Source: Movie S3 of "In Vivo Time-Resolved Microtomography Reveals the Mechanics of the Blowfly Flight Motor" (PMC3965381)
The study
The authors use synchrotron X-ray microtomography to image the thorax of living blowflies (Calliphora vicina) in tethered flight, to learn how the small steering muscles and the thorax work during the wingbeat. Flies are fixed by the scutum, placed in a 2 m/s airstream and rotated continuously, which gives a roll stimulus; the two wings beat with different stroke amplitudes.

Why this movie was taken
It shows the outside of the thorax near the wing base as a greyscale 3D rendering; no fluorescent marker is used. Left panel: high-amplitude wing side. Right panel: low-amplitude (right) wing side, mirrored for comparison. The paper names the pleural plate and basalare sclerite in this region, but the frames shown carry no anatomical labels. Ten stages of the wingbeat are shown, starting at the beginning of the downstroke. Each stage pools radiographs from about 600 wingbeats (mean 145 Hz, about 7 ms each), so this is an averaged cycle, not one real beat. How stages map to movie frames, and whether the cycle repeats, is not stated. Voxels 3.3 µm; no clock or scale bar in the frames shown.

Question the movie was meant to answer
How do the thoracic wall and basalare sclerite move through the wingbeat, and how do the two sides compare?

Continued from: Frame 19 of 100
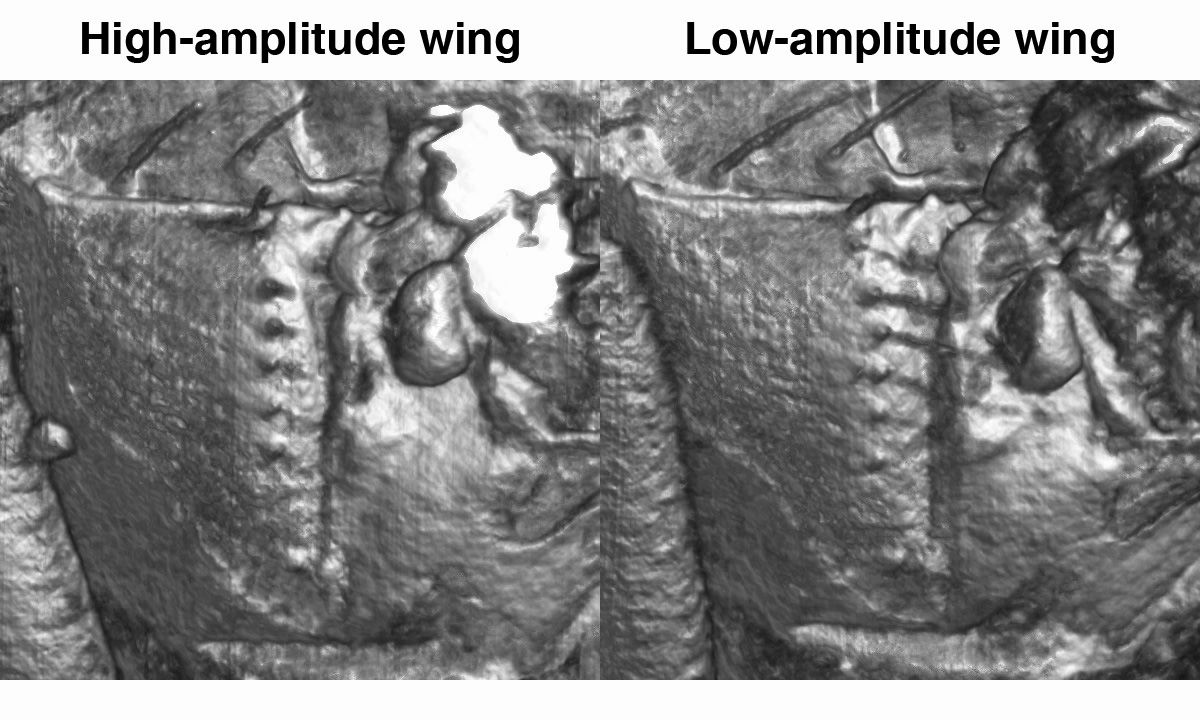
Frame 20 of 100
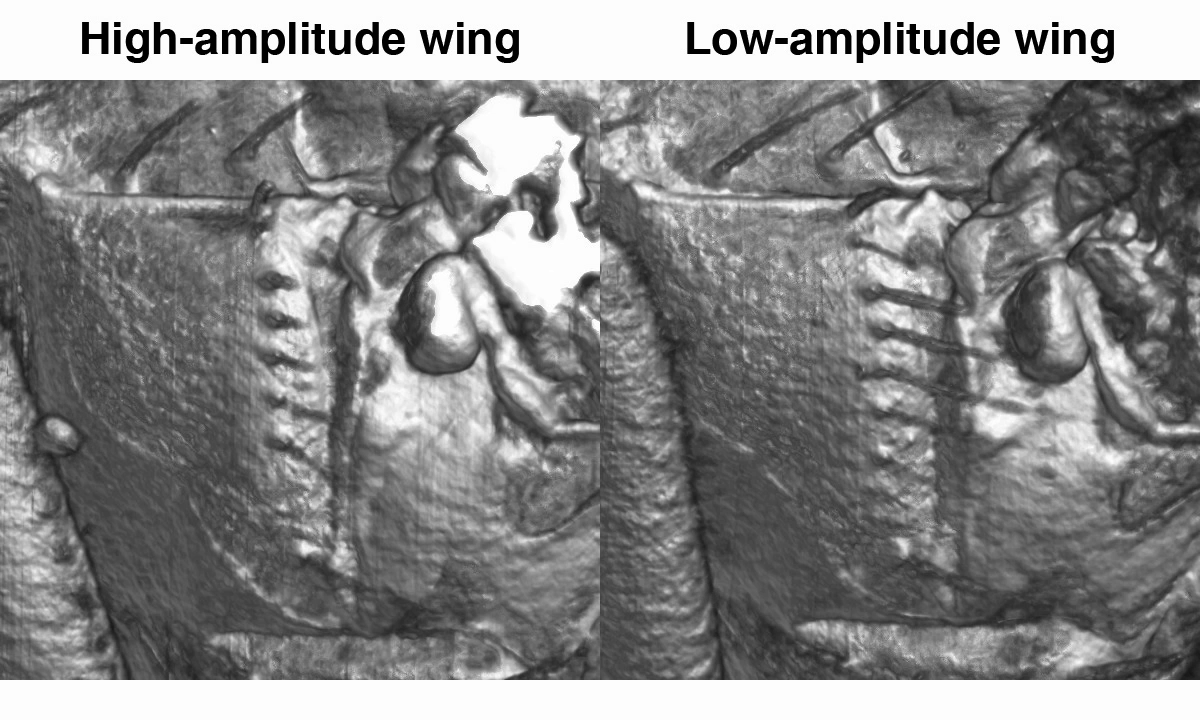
The upstroke-like recovery continues, and the high-amplitude wall again covers more ground. Its ampulla-like bulb moves back and up somewhat further than the low-amplitude bulb. The ridge behind it rises, the cleft shifts back with the wall, and the bristled strip widens; the scutal edge rises too, by less than half as much as the bulb. Dorsoventral shortening and cuticular recoil probably drive this, restretching the dorsal longitudinal muscles.

The high-amplitude basalare retreats and rises almost as far as its bulb, as if carried by the wall. It also changes from a rounded lobe to a longer hook whose tip overlaps the cleft. Because the same hook was sharp when the wall held still at its forward limit, the change is probably not tied to one end of the stroke; averaging of the faster stages may simply soften the tip, although some rotation of the sclerite cannot be excluded.

The high-amplitude wall, which advanced further, now recovers further, favouring a real difference in travel between the sides. The pose is that of ten frames earlier, the same averaged stage replayed.

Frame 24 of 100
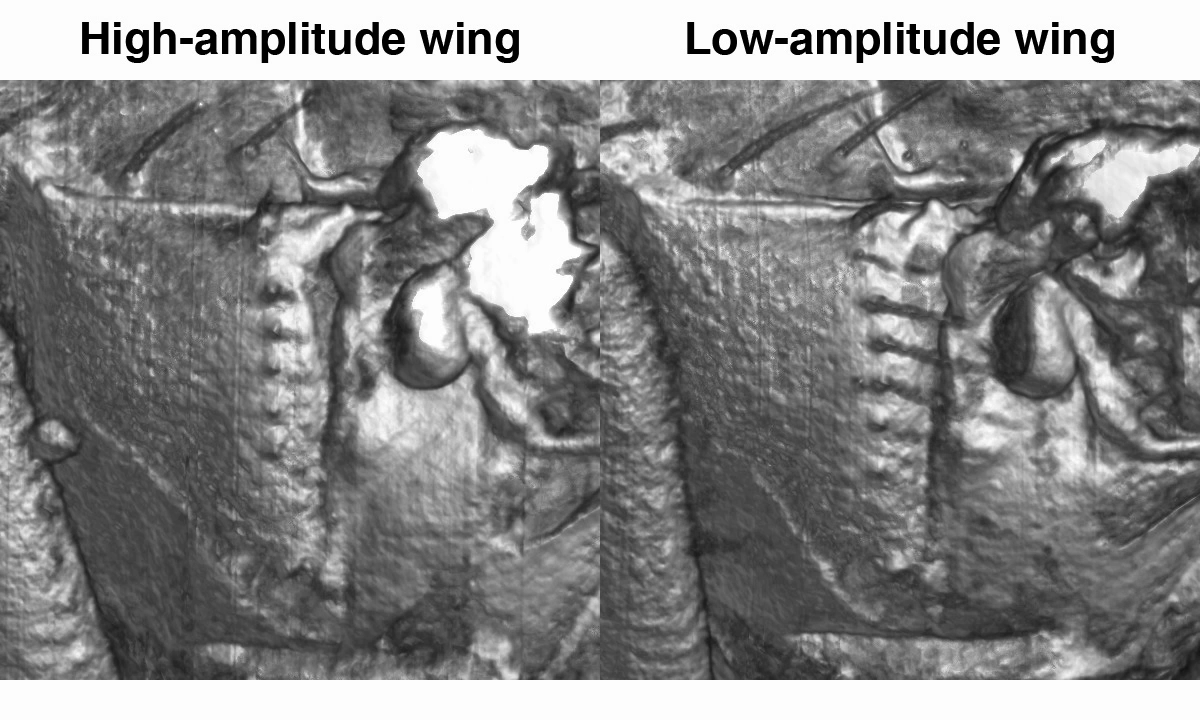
The flight motor completes its upstroke recovery, turns around and begins another downstroke, as the looped cycle requires. Both ampulla-like bulbs rise slightly, hold for about one step, then sink and move forward in the last two steps, while the broad low-amplitude cleft closes to a dark line. Dorsal longitudinal muscles, stretched during the recovery, are probably now shortening through delayed stretch activation.

Both probable basalares go with the wall. In the last step the high-amplitude one presses forward toward the plate edge about as far as its bulb, and the low-amplitude one advances by a similar fraction of its own bulb's smaller move. Both lose the crisp hook seen during the pause and become softer, rounder outlines. Wing-base rotation or steering-muscle tension could reshape them, but the softening accompanies faster motion on both sides, so averaging may contribute.

Both bulbs start forward in the same step, so the start of the downstroke-like motion gives no sign of a delay between the sides.

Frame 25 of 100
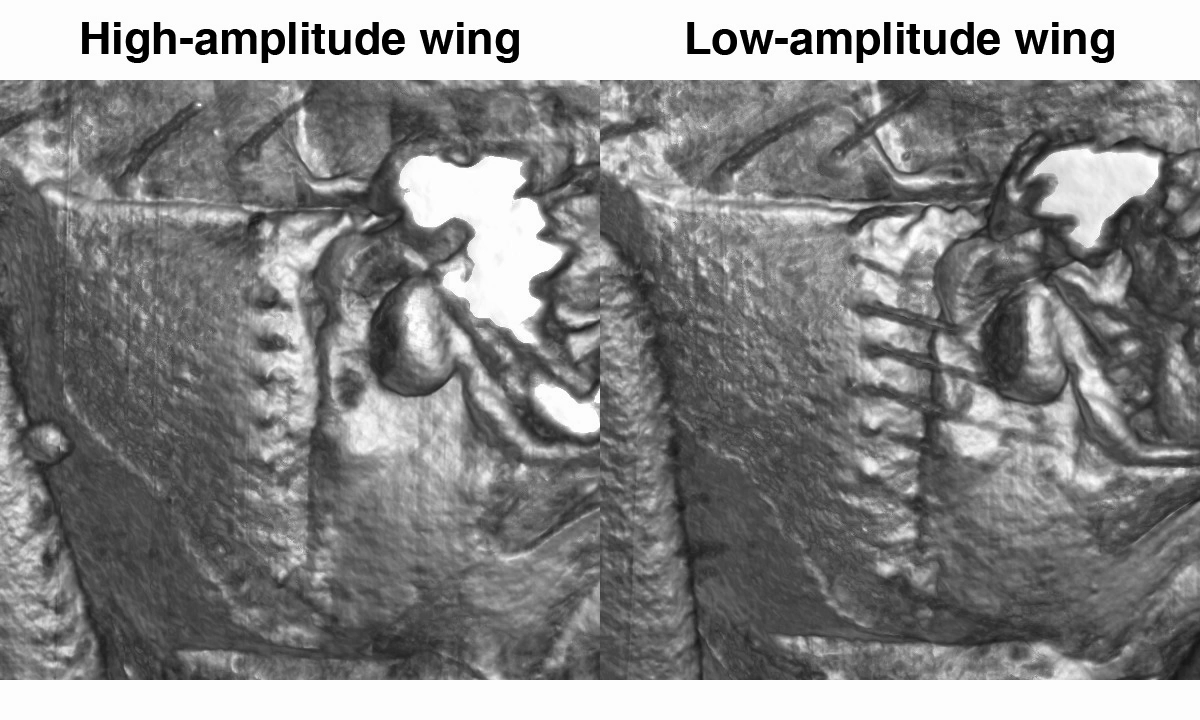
The downstroke-like compression continues, with the high-amplitude wall again making the larger forward move. Its ampulla-like bulb swings forward about half as far again as the low-amplitude bulb, while both sink a little further. The cleft gains on the bristle row, whose bases also sink and shift forward, more at the lower end of the row than near the scutum. The plate therefore pivots as well as lowering, and the strip between bristles and cleft narrows. The lower pleuron edges forward beneath the held scutum. Dorsal longitudinal shortening probably still drives this.

The low-amplitude basalare moves forward nearly as far as its bulb, as does the high-amplitude one, which broadens into a rounded lobe. Both had also advanced with their walls in the previous step, so passive linkage to the wall accounts for most of their motion; steering-muscle tension could still set small differences in pose.

The pose is the one seen ten and twenty frames earlier, the same averaged stage replayed, so it adds no new evidence of asymmetry.

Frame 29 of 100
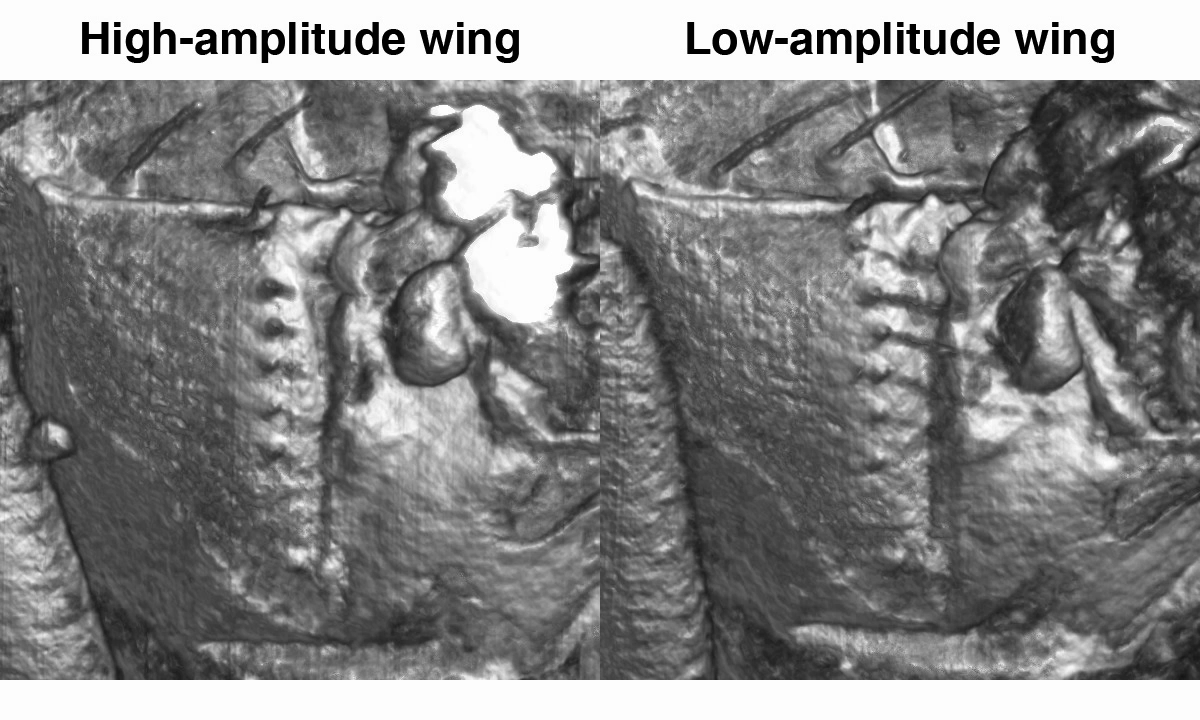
The flight motor reverses again from downstroke-like compression to upstroke-like recovery. Both bulbs advance slightly, hold for a step, then retreat; on the high-amplitude side the retreat is fastest in the last step, when both bulbs also rise most. The likely sequence is the dorsoventral muscles being stretched, developing delayed force, then shortening together with cuticular recoil.

The low-amplitude hinge folds already look rearranged while its bulb has barely moved. The wing base may therefore start turning before the wall recovers, though the changing blank patches make this tentative.

The low-amplitude basalare moves back and up as its cleft broadens, but by somewhat less than its bulb. A lag of a fraction of a step through compliant cuticle would explain that, and steering-muscle tension could too. The high-amplitude basalare covers about the same retreat as its bulb. As a replay, this adds no independent evidence.

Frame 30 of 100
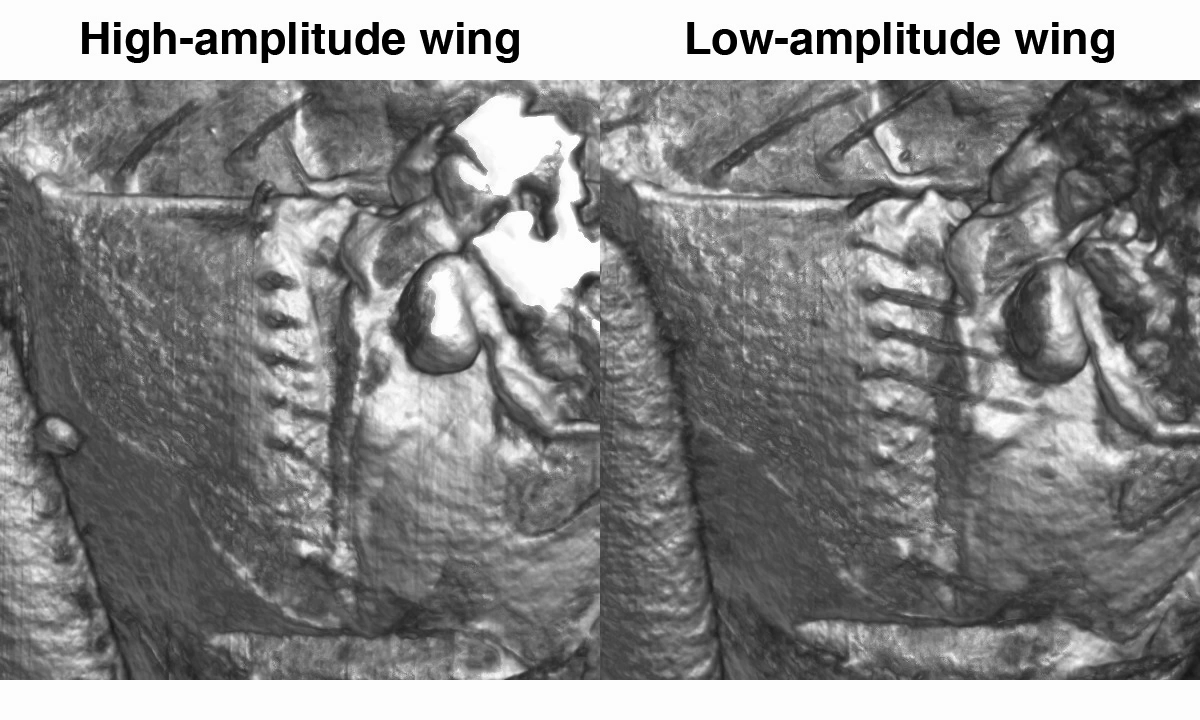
The upstroke-like recovery continues, probably through dorsoventral muscle shortening and cuticular recoil, and the high-amplitude wall again moves further. Its ampulla-like bulb rises and shifts back up to about half as far again as the low-amplitude bulb, and the cleft moves back and widens. The scutal edge rises with the wall, by less than half the bulb's rise, so the margin of the held scutum is springing back too.

The ridge behind the high-amplitude bulb now emerges as a continuous fold running down from the wing base. It may be unfolding as the wing base rotates, although a change in the rendered surface could also reveal it. The bulb itself moves back as a whole, its front and rear margins together.

The high-amplitude basalare moves back and up almost as far as the bulb, and its lobe sharpens into a hook over the cleft as the wall slows. Bulb and basalare thus share both components of the motion, as expected of pieces carried on the same flexing wall. The pose is that of ten frames earlier, a replay.

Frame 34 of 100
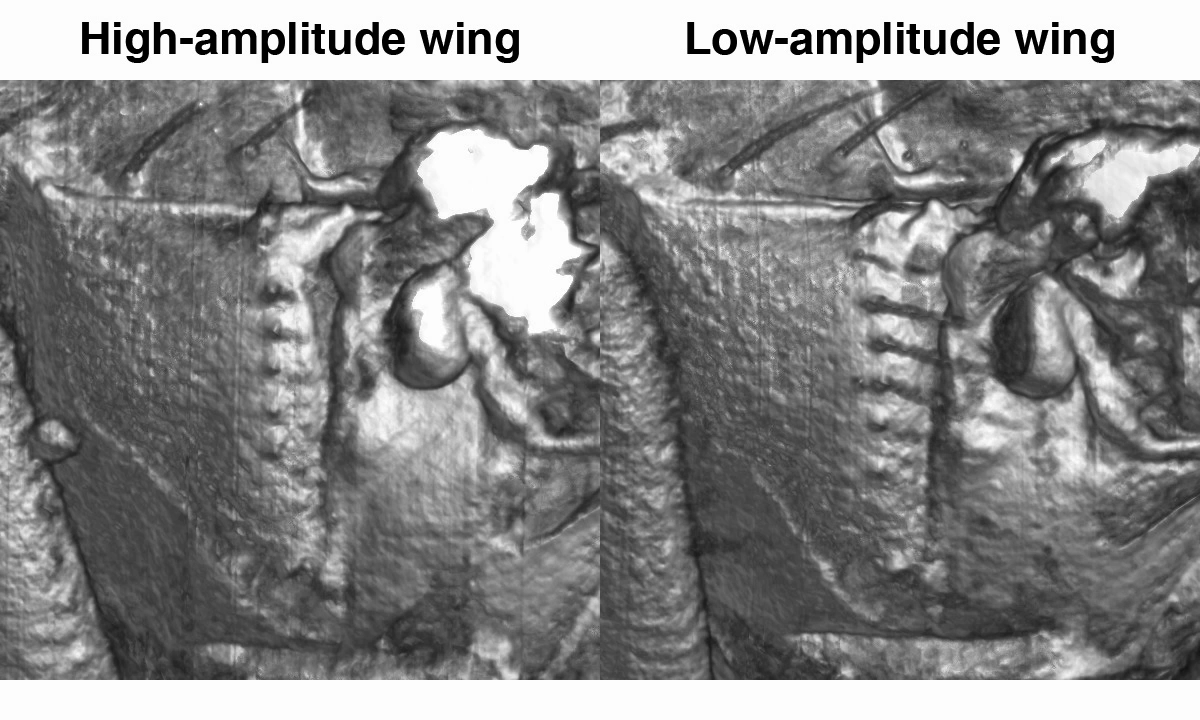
The flight motor tops out its upstroke recovery and begins another downstroke-like compression. Both ampulla-like bulbs rise slightly, hold for about one step, then sink and move forward over the last two steps, faster in the second. Stretched dorsal longitudinal muscles developing delayed force would produce this pause and acceleration.

The bristled plate sinks nearly as far as the bulb on the high-amplitude side and about two-thirds as far on the other, and the scutal edge is drawn down by about a third as much as the bulb. The upper bristles hardly move forward, but the lower ones advance roughly half as far as the bulb. The side wall therefore lowers largely as a unit and pivots beneath the held scutum, while the bristled strip and the cleft take up the remaining difference in forward travel near the hinge.

The high-amplitude basalare advances about as far as its bulb in the last step and loses its hook as the hollow above the bulb closes; its counterpart also advances with its wall. Wing-base rotation or steering-muscle tension could alter their outlines, but this is the averaged cycle replayed.

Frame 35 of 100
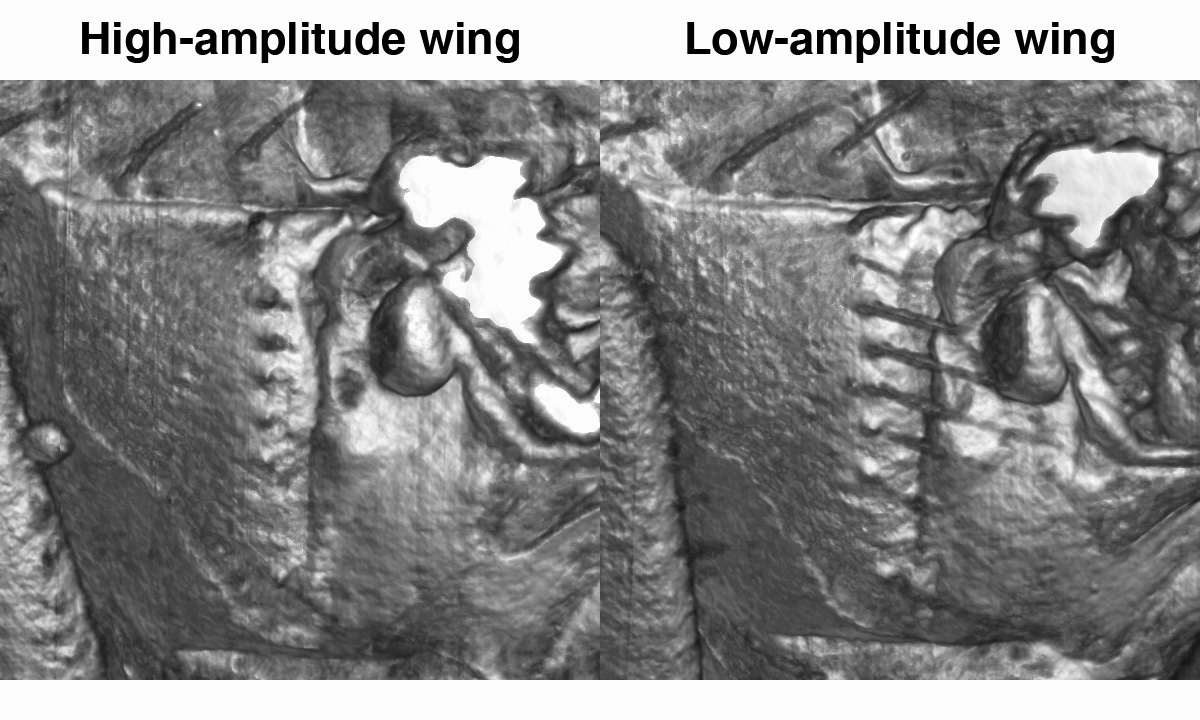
The downstroke-like compression continues, probably with the dorsal longitudinal muscles still shortening, and the high-amplitude wall again moves forward more. The cleft, the small pit in front of the ampulla-like bulb and the lower pleuron advance together beneath the held scutum, with less sinking than in the previous step.

The high-amplitude bulb may also tilt slightly. Its upper end, next to the wing base, advances a little further than its lower end, whereas the two ends of its counterpart move nearly equally. Wing-base rotation could be pulling the bulb's attached end, and a larger stroke would pull harder, but the difference is small and the changing blank patch beside that end makes it tentative. Both the bulb and the cleft move about half as far again as on the low-amplitude side, so the left–right difference is shared by the wall.

The high-amplitude basalare advances about as far as the bulb and rounds into a lobe. This is the same averaged stage as ten frames earlier.

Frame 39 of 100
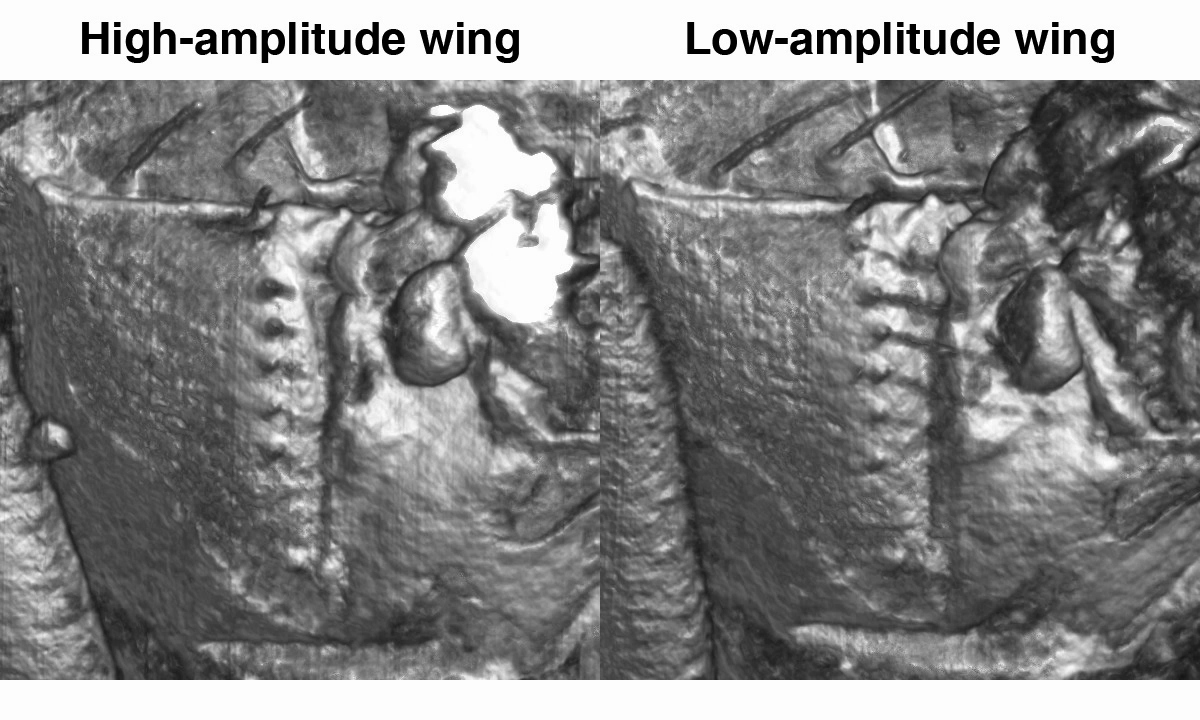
The flight motor again turns from downstroke-like compression to upstroke-like recovery, probably as stretched dorsoventral muscles develop delayed force and cuticular recoil assists. The high-amplitude bulb advances a little, holds for one step, then moves back, slowly at first and fastest in the last step. At the forward limit its lower cleft tightens into a thin continuous line and reopens as the wall retreats. The pit in front of the bulb pales during the hold, but it also pales when the wall pauses at the opposite limit, so its darkening probably follows wall motion through shading or averaging more than folding.

The low-amplitude bulb follows the same sequence with smaller travel: a slight advance, a hold, and a first backward step as large as its counterpart's. Its turnaround is therefore not clearly early or late. Its hinge surface changes before the bulb moves back, again hinting that the wing base turns before the wall. This is a replay, not independent evidence.

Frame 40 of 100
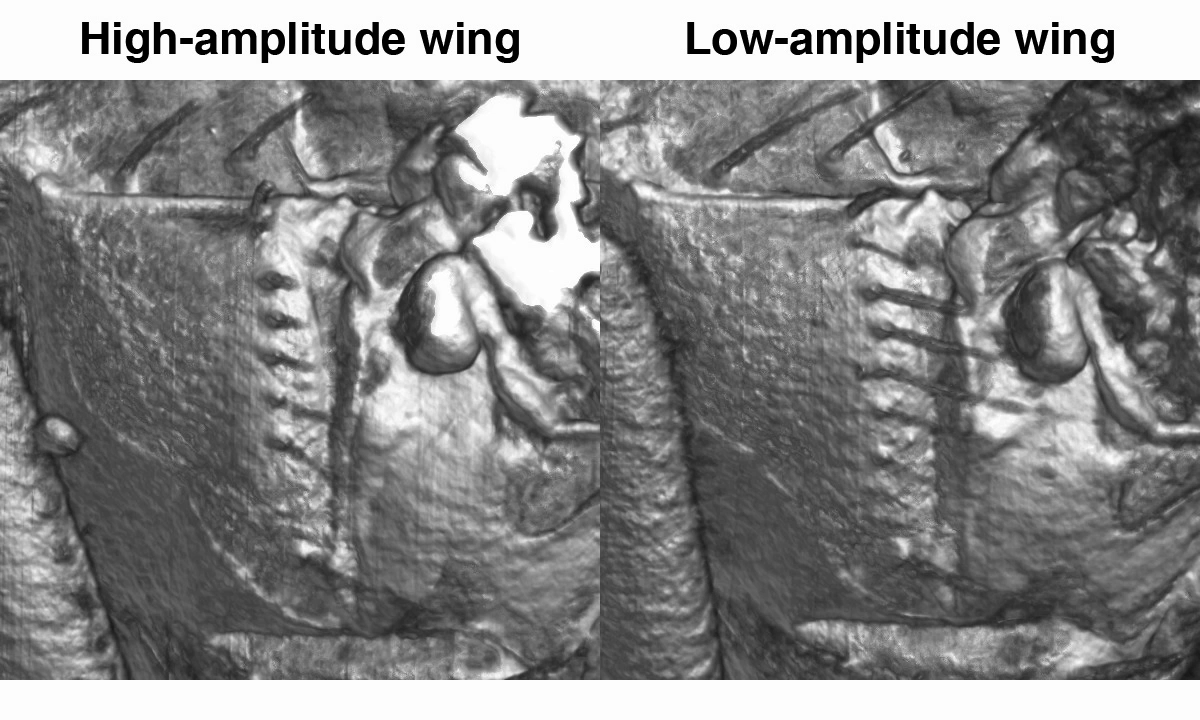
The upstroke-like recovery continues, probably through dorsoventral muscle shortening and cuticular recoil, with the high-amplitude wall moving back further. The lower pleuron shares this: its lower edge moves back about a third further than its counterpart, and both edges rise. The bristled plate rises too, and its lower bristles move back more than the upper ones, so the plate is pivoting back beneath the held scutum as the cleft retreats and the strip in front of it widens.

The high-amplitude bulb moves back as a whole, its front and rear margins by similar amounts, and its rear part rises more than its front. That small turn could come from the rotating wing base pulling on it. The bright patch on its most prominent face may mean it now bulges beyond the rendered volume.

The high-amplitude basalare moves back and up with the wall and shows a crisp hook again. The hook was also crisp at the forward limit, so it need not mean rotation. This is the same averaged stage as ten frames earlier.

